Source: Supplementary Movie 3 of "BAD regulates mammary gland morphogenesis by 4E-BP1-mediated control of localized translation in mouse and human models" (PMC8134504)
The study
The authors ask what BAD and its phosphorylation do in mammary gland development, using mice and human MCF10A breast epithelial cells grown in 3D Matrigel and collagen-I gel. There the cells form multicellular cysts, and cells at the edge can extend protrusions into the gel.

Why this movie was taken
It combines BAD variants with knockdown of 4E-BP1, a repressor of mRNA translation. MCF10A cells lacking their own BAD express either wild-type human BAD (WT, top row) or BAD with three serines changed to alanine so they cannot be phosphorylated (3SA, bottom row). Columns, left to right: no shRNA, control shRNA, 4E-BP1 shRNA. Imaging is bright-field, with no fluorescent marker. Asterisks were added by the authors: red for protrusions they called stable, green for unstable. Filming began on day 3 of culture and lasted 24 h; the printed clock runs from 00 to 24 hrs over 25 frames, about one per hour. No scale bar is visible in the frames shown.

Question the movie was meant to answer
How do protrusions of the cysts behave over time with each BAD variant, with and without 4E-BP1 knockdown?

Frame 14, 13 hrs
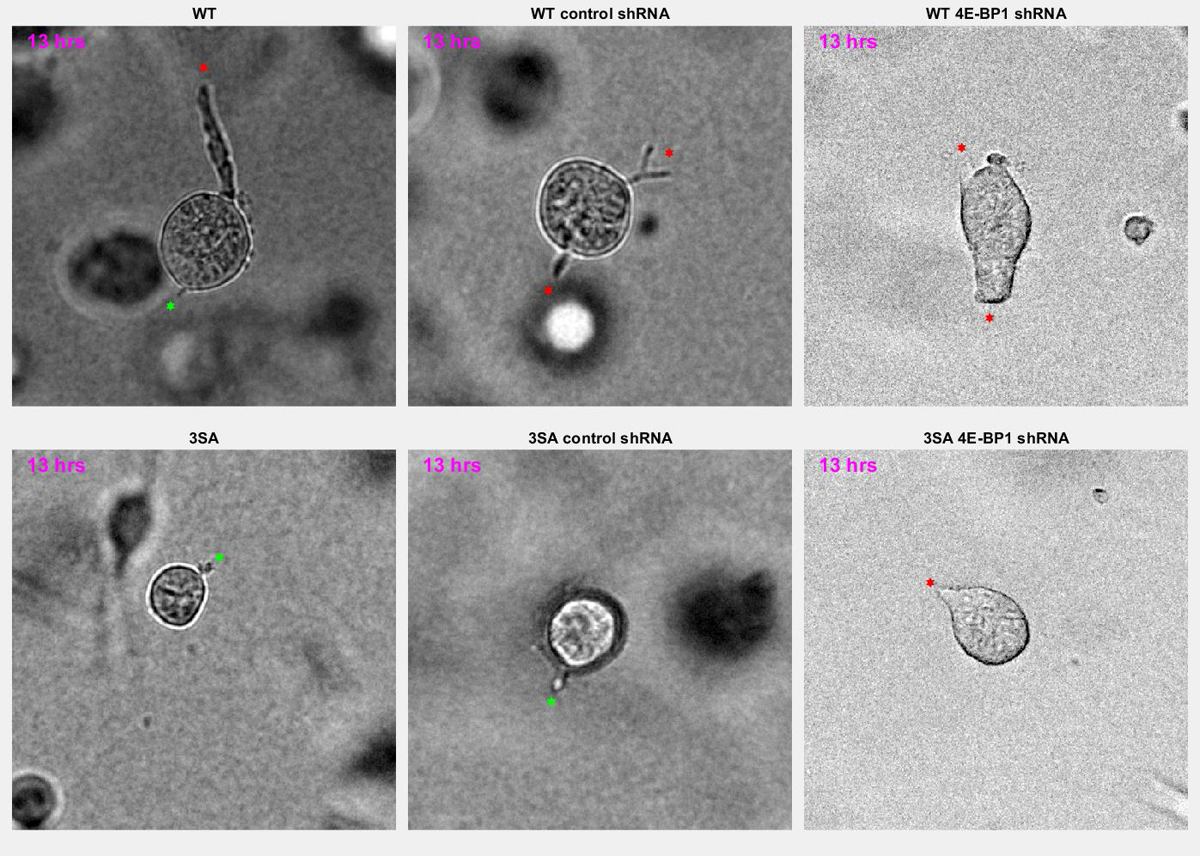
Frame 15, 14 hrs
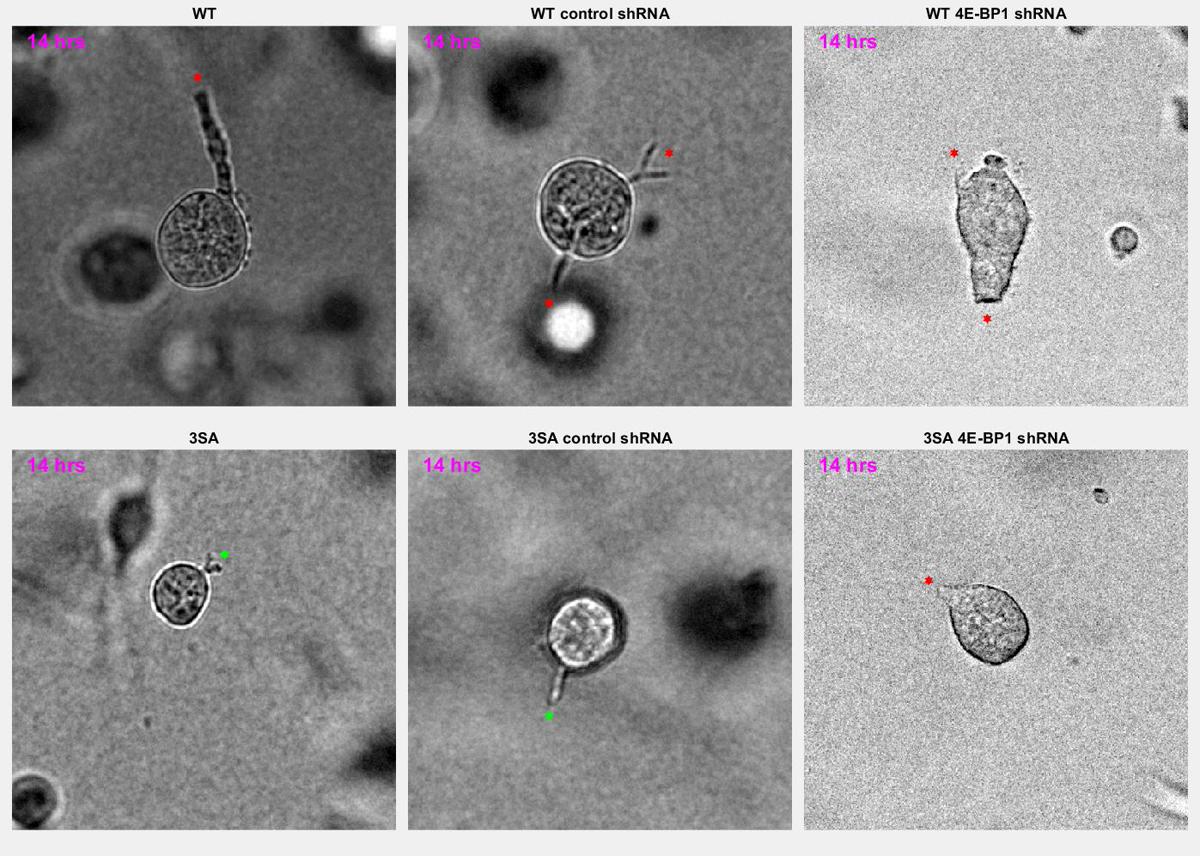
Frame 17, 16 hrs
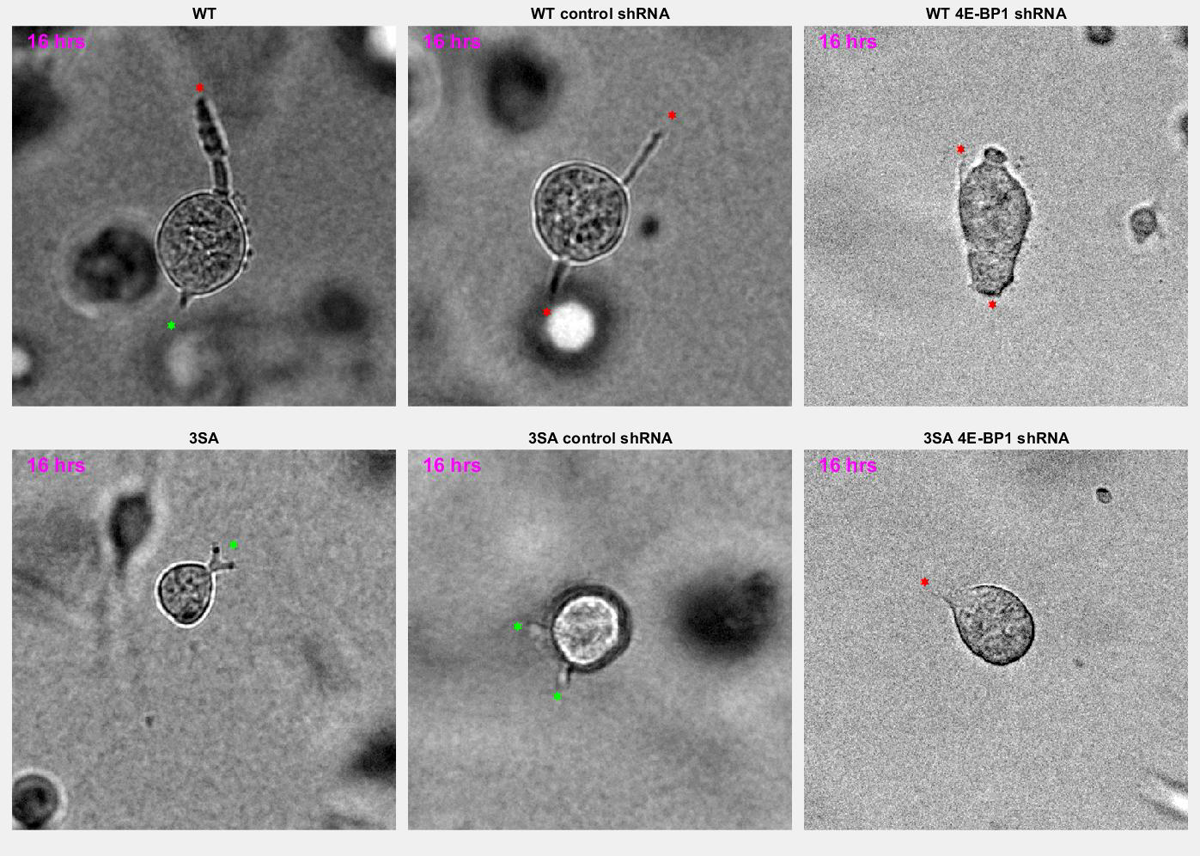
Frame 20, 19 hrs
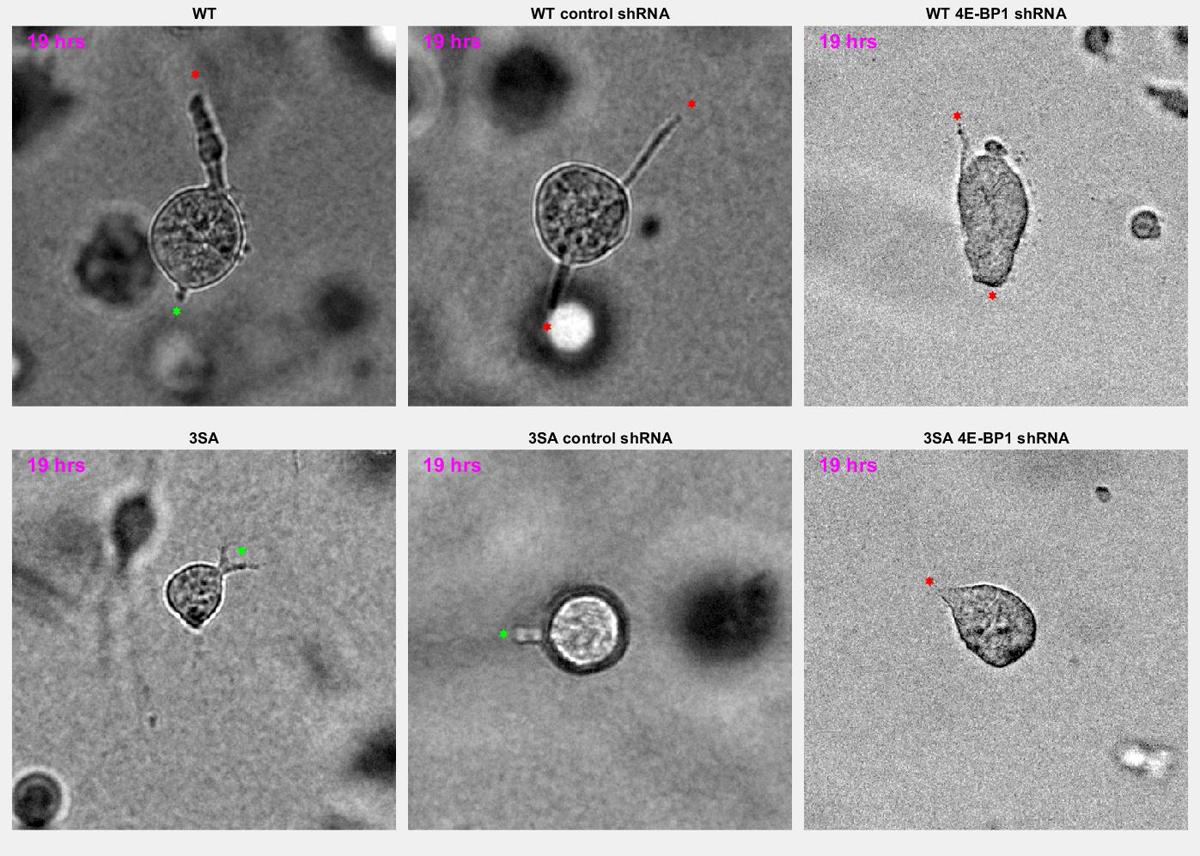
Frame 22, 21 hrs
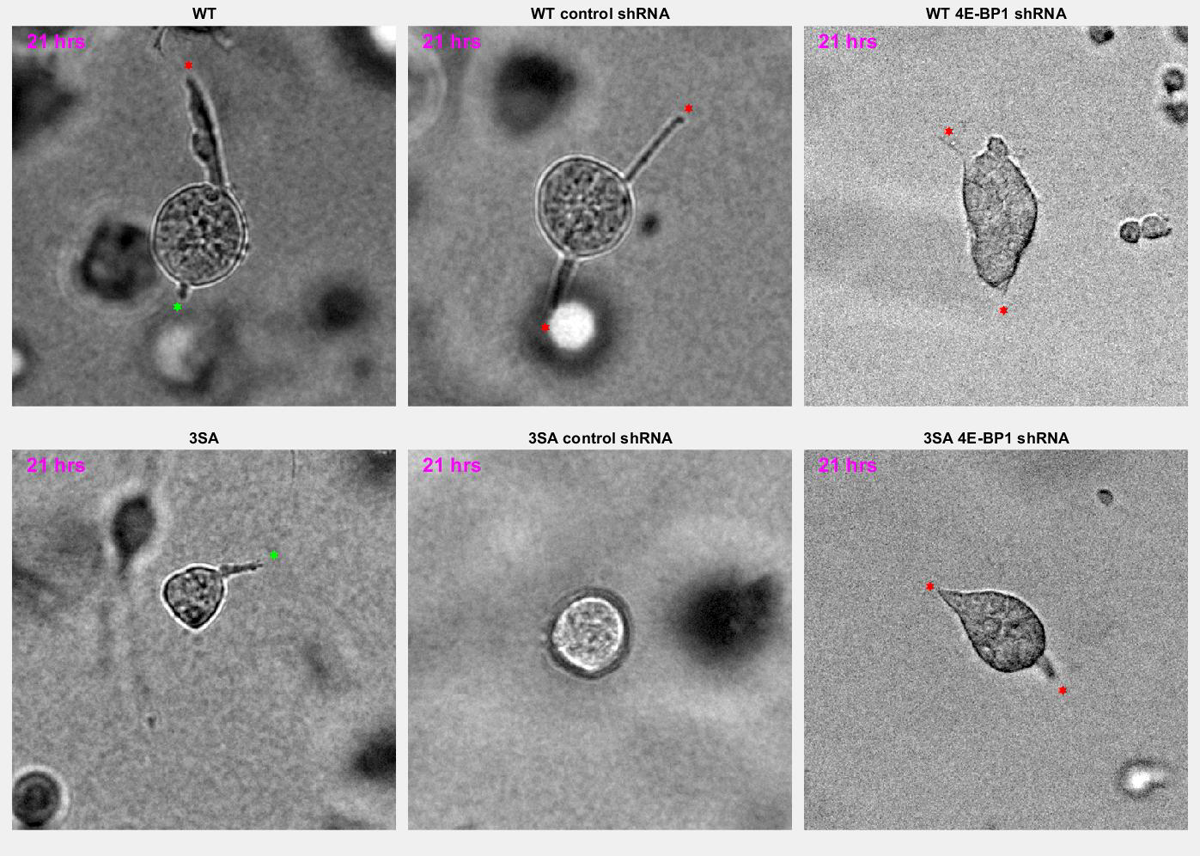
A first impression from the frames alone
The older process of the 3SA knockdown cyst changes from a wandering tip to a point fixed in the gel, and stays fixed while the body is drawn away. Frames: measured by eye against the gel particle, the marked tip wanders over about half a cyst width during 00-11 hrs, but from about 17 hrs it stays within roughly a tenth of a cyst width. From 20 hrs the rear process grows and the cyst body shifts about a fifth of a cyst width toward it, yet the old tip does not follow and its taper lengthens. Inference: the tip matures from a length-fluctuating process into a real anchor, and the later rear pull acts as a natural load test that it passes. The notes describe a retained site, not a change in tip dynamics or a body shift. This suggests that 4E-BP1 loss permits slow adhesion maturation, which would be a sharper phenotype than 'stable'. Caveats: the tip is read from a hand-placed asterisk, and the particle may lie at another depth.

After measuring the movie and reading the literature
Wandering cyst protrusion tip becomes fixed in gel
In one filmed breast-cell cyst (1 of 3 knockdown protrusions measured), a protrusion tip first jumps in and out every hour and then holds one spot in the gel for about 12 hours, even while the cyst body moves away; some cysts without the knockdown settle in a similar way, and what holds the tip was not tested.

What is untested comes first. The claim of a maturing anchor needs an adhesion marker or a force test, and more 3SA knockdown cysts; neither is available. What can be counted speaks against a rule: the pattern is in 1 of 3 knockdown tips and 3 of 9 WT tips without knockdown.

The pixel claim is right for the one tip. In the 3SA 4E-BP1 knockdown cyst, the old tip moves in and out along its axis for about 11 hours, then keeps its place in the gel. Against a gel particle, rms wander falls from 10.8 px (0-11 h) to 4.0 px (12-24 h) and 3.0 px (17-24 h); a tip segmented without the asterisk gives 10.6, 3.6 and 2.7 px, and a second particle agrees. The fall is largely done by about 12 h, not 17 h. Focus varies more in the early hours, which is a caution, but tip position does not follow it.

The body shift is also real. As the rear process grows, the body centre moves 17 px, 0.23 of a diameter, the tip less than 3 px, and the process lengthens at constant body radius.

The interpretation goes further than the evidence. A restless tip becoming fixed is what adhesion to the gel would give, and the paper links stable protrusions to focal adhesion maturation, with paxillin data in WT and 3SA but not in the knockdown. Adhesive settling is my best explanation, at about 55%.

Two measurements weaken the stronger reading. First, the body also moved 16.6 px away at 3-5 h, and the wandering tip was not dragged inward but went outward; body and tip steps show no clear coupling early or late. So the late shift does not work as a load test. Second, the pattern is not tied to 4E-BP1 loss. Both WT tips in Movie 1 go in and out and then hold, and one Movie 2 tip elongates and then holds, while six WT tips and both WT knockdown tips do not meet the same criterion.

The paper plots lifetime and length only. In Fig. 7b, what appears to be this cyst is marked stable throughout, so the early restlessness of a 'stable' protrusion is not described. That is the modest addition. Protrusions that extend and retract until adhesion holds them are described for MCF10A acini and cancer spheroids.

Tip variance in the authors' 27 knockdown protrusions (Fig. 7), with paxillin staining before and after 12 h, would decide it.

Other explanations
1. Asterisk placement, stage drift or a moving particle: about 5%; asterisk, mask tip and two particles agree. 2. Focus: about 10%. Hourly change of cyst contrast is larger early than late (9.9 against 4.0 grey levels), which speaks for it; but early tip position does not follow contrast (rho -0.33, p 0.30; steps -0.50, p 0.12), and contrast still changes by 27 grey levels after 12 h while the tip holds. The large jumps are visible in registered crops. 3. Tip goes quiet, or sits at a gel obstacle or in an old track, without a maturing adhesion: about 25%; not excluded in bright-field. 4. The late body shift is a load test passed by a mature anchor: weak, about 10%. A similar 16.6 px shift at 3-5 h did not drag the tip inward either, when it was still wandering. Body and tip steps along the axis are not clearly coupled early (r -0.08 asterisk, -0.20 mask, n 11) or late (0.15, 0.43, n 12), so no pull on the tip is shown. 5. One cyst varying by chance among protrusions that settle or not: about 20% that the pattern says nothing about genotype-wide behaviour beyond this; not separable with n = 1. These rivals overlap.

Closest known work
PMC8134504 (source, opened): nearest; same nascent-to-stable transition dependent on 4E-BP1. Differs: scores lifetime and length. Left as new: in one cyst, a tip scored stable from 0 h was still moving by half a cyst diameter until about 11 h. PMC8394122 (passages opened): MCF10A acini; short protrusions in fast retraction cycles said to need ECM adhesion sites for stabilisation; force-transmitting adhesions at microspikes. Differs: no 4E-BP1, cyst on a stiff substrate. PMC10605924 (passages opened): cancer spheroid protrusions in collagen extend and retract at about 25 um/h until final length, persist, and pull by integrin a2b1 and myosin II. Differs: cancer cells, matrix displacement as readout. Title and abstract only: PMC6946139 (matrix displacement with endothelial protrusions) and PMC4171609 (4E-BP1 silencing, EMT and migration).

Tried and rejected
My earlier wording that WT cysts in general do the same was too wide: on one criterion it is 3 of 9 WT tips. Particle B at the lower border was dropped: clipped by the frame. The first body centroid was biased by halo and rear process and was replaced by a circle fit excluding the process sectors. At 15-17 h the mask misses a faint thin tip, so it falls short of the asterisk by up to about 25 px. Body-tip coupling as a sign of pulling: no clear result. The WT knockdown panel has no usable fixed particle, so tip-to-tip distance was used. Other-panel tips are read from asterisks only. The newer rear process of this cyst exists only from 20 h and has no early window.

